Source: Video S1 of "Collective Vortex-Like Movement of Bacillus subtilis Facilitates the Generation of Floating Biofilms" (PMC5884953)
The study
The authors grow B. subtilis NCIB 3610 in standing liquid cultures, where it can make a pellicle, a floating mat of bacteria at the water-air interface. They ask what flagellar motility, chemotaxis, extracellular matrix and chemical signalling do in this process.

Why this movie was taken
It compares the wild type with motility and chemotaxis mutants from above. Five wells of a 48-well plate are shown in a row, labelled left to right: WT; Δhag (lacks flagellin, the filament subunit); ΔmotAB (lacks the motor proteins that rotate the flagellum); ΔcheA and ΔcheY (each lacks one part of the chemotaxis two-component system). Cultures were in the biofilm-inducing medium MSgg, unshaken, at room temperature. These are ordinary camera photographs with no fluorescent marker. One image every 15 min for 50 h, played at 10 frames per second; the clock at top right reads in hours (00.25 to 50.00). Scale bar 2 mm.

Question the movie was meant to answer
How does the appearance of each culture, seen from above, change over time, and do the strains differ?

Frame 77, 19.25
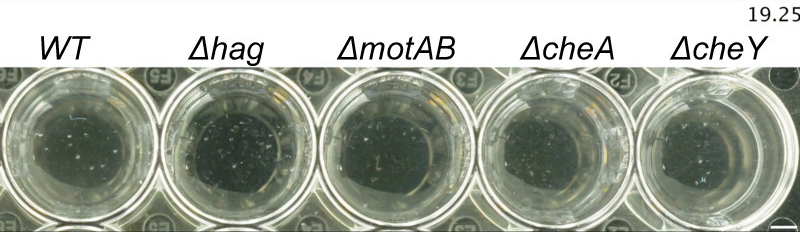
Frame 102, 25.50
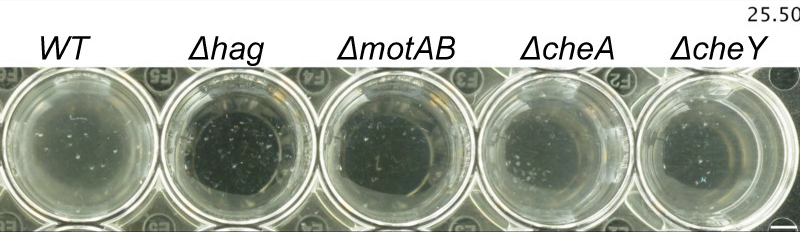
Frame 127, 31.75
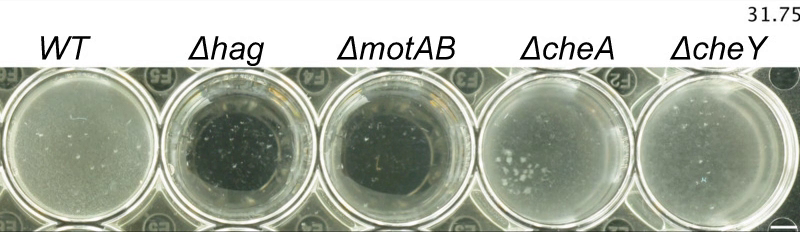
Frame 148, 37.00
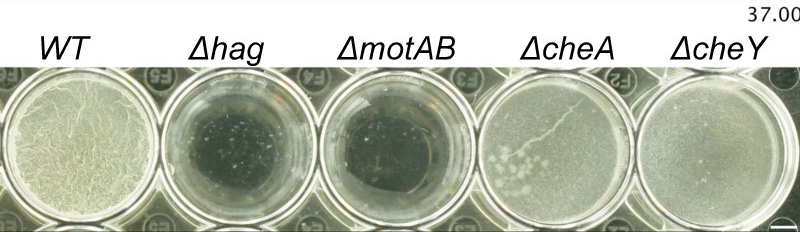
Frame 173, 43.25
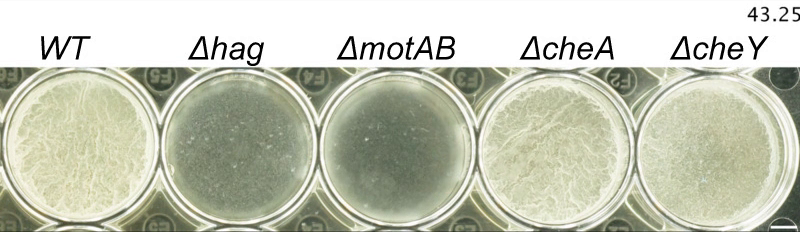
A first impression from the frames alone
The ΔcheA film buckles in one step: a fold of about 7 mm appears whole within 15 min. Seen: no fold at 34.25 h and a complete long fold at 34.50 h. Many pale clusters beside it shift by up to about 0.1 mm in the same step while the plate stays still. Wild-type creases instead lengthen and multiply over several hours. Inference: a thin cohesive sheet stored compression and then failed at one place, as in subcritical buckling or local delamination. The wild type crossed its threshold at many sites. The fold ends among the clusters, so thick inclusions may guide where it yields. A jolt could have been the trigger.

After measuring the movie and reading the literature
A floating bacterial film folds within 15 minutes
In one well, a floating film of chemotaxis-defective bacteria formed a 7 mm fold between two photographs 15 minutes apart, with film drawn in from both sides; what drove it is untested, and a still in the same paper shows similar long lines in a wild-type film.

First, what is missing: there is one fold, in one well, photographed every 15 min, with no replicate, no faster imaging and no tapped control. The one available test of stored elastic strain came out against it.

Bacillus subtilis builds a floating skin of cells and matrix. In the ΔcheA well the skin is smooth at 34.25 h and carries a 7 mm fold at 34.50 h. Contrast along its path rises from 2.2 to 37.5 grey levels in one interval, in 4 of 4 quarters, and barely changes in the next. Film on both sides moved towards the line, about 0.15-0.17 mm in total, so it is a fold and not a tear or a fibre. Eight of nine tracked clusters moved. Plate marks and 4 of 4 other wells stayed at baseline. The observation is confirmed.

The mechanism is less secure. For hours the film had spread outwards and slowed near the wall, and its expansion dipped in the last interval before folding. That suits growth against a wall. But if compression stored in the sheet had been released, the film beside the fold should have expanded more than usual. In the lower-right half it did not (+0.82% against a usual 0.7-1.0%, or -0.1% with the rim left out). It slid almost rigidly, and the change lay in the outer rim, where fixed reflections blur the measurement. Slip at the wall is therefore a serious rival, and a brief jolt could have set the moment. I put growth compression at 65% and a true jump instability at 25%.

The contrast with wild type is also narrower than first written. Most wild-type ridges rose over hours (52 points), but 1 of 6 connected wild-type ridges and 2 of 9 later ΔcheA ridges made over half their rise in one step. ΔcheY, in the same chemotaxis pathway, showed no comparable fold, and its film slowed without one. No gene effect can be claimed, and the role of the clusters is untestable.

The paper does not describe the event, and its ΔcheA motion plot ends before it. Yet Fig. S1 shows a disturbed wild-type film crossed by similar long lines, without comment. The kind of event is known: B. amyloliquefaciens pellicles spread to the wall, then form a few early large folds (PMC12141842). What remains is a dated, mapped example in one well. Replicates at seconds per frame, with the rim in view and some plates tapped, would decide between the causes.

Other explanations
1. The rim of the film slipped or let go at the wall and the sheet slid inwards, piling up at a line (about 20% as the main cause, and it could also act with compression). For: near-rigid sliding, with the change confined to the outer rim. Against: fixed reflections bias rim vectors to zero; the rim is not resolved.
2. Jolt or handling as trigger (about 20%, compatible with either cause). For: the source's Fig. S1 shows long lines in a disturbed wild-type film. Against: no lasting shift of plate or of 4 other wells, though a brief jolt would leave none.
3. Surface-tension or meniscus change (about 7%): not excluded.
4. Mistimed photo or exposure change (<5%): brightness rose slightly in several wells at frame 138, but also at 140, and only ΔcheA moved.
5. Crack, fibre, lid mark (<3%): excluded by convergence.
Cluster guidance: cannot tell (n = 1). A ΔcheA effect: not supported; ΔcheY in the same pathway showed none, and similar lines occur in a wild-type still.

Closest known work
Nearest: PMC12141842 (opened; B. amyloliquefaciens pellicles, also 15 min per photo): film moves to the walls at up to 0.25 mm/h, then "few early large vertical folds, followed by small numerous disordered wrinkles", explained by confined growth reaching a buckling threshold. Same order of events and mechanism; other species, open dishes. Left as new: one whole fold within one interval in a B. subtilis film, with a displacement map, in one well.
PMC8157956 (opened, 23; Vibrio cholerae): confined confluent pellicle buckles into primary wrinkles; initial heterogeneity sets the route.
PMC9005697 (opened, 26; B. subtilis): large localised folds coexist with wrinkles in mature pellicles.
PMC6499031 (opened, 29): motility and chemotaxis mutants pass the same surface stages as wild type, including wrinkling.
PMC3568355 (Trejo 2013, B. subtilis pellicle wrinkling): could not be opened (28), so an earlier report there is not excluded.

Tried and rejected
My first reading, a bulk elastic recoil of about 2% in area: rejected, because the negative value comes from convergence at the fold while the lower-right half shows no excess strain. Slower spreading as proof of stress relief: rejected, ΔcheY also slowed without a fold (36). WT as purely gradual: narrowed, 1 of 6 connected WT ridges was abrupt, though weak in size (4.4 to 5.4). Drift, flicker, common shift: do not explain it (1, 6, 22). The segmentation also returned a cluster-region component with a meaningless fraction of 2.24 (39); not used. Area tracking gives down to -0.7% in ΔmotAB, where no film is visible yet at that time, and 1-2% in WT at 37.5-40 h, so small values are not trusted (36). Falling contrast on the fixed path after frame 141 is the fold becoming wavy (7, 21).

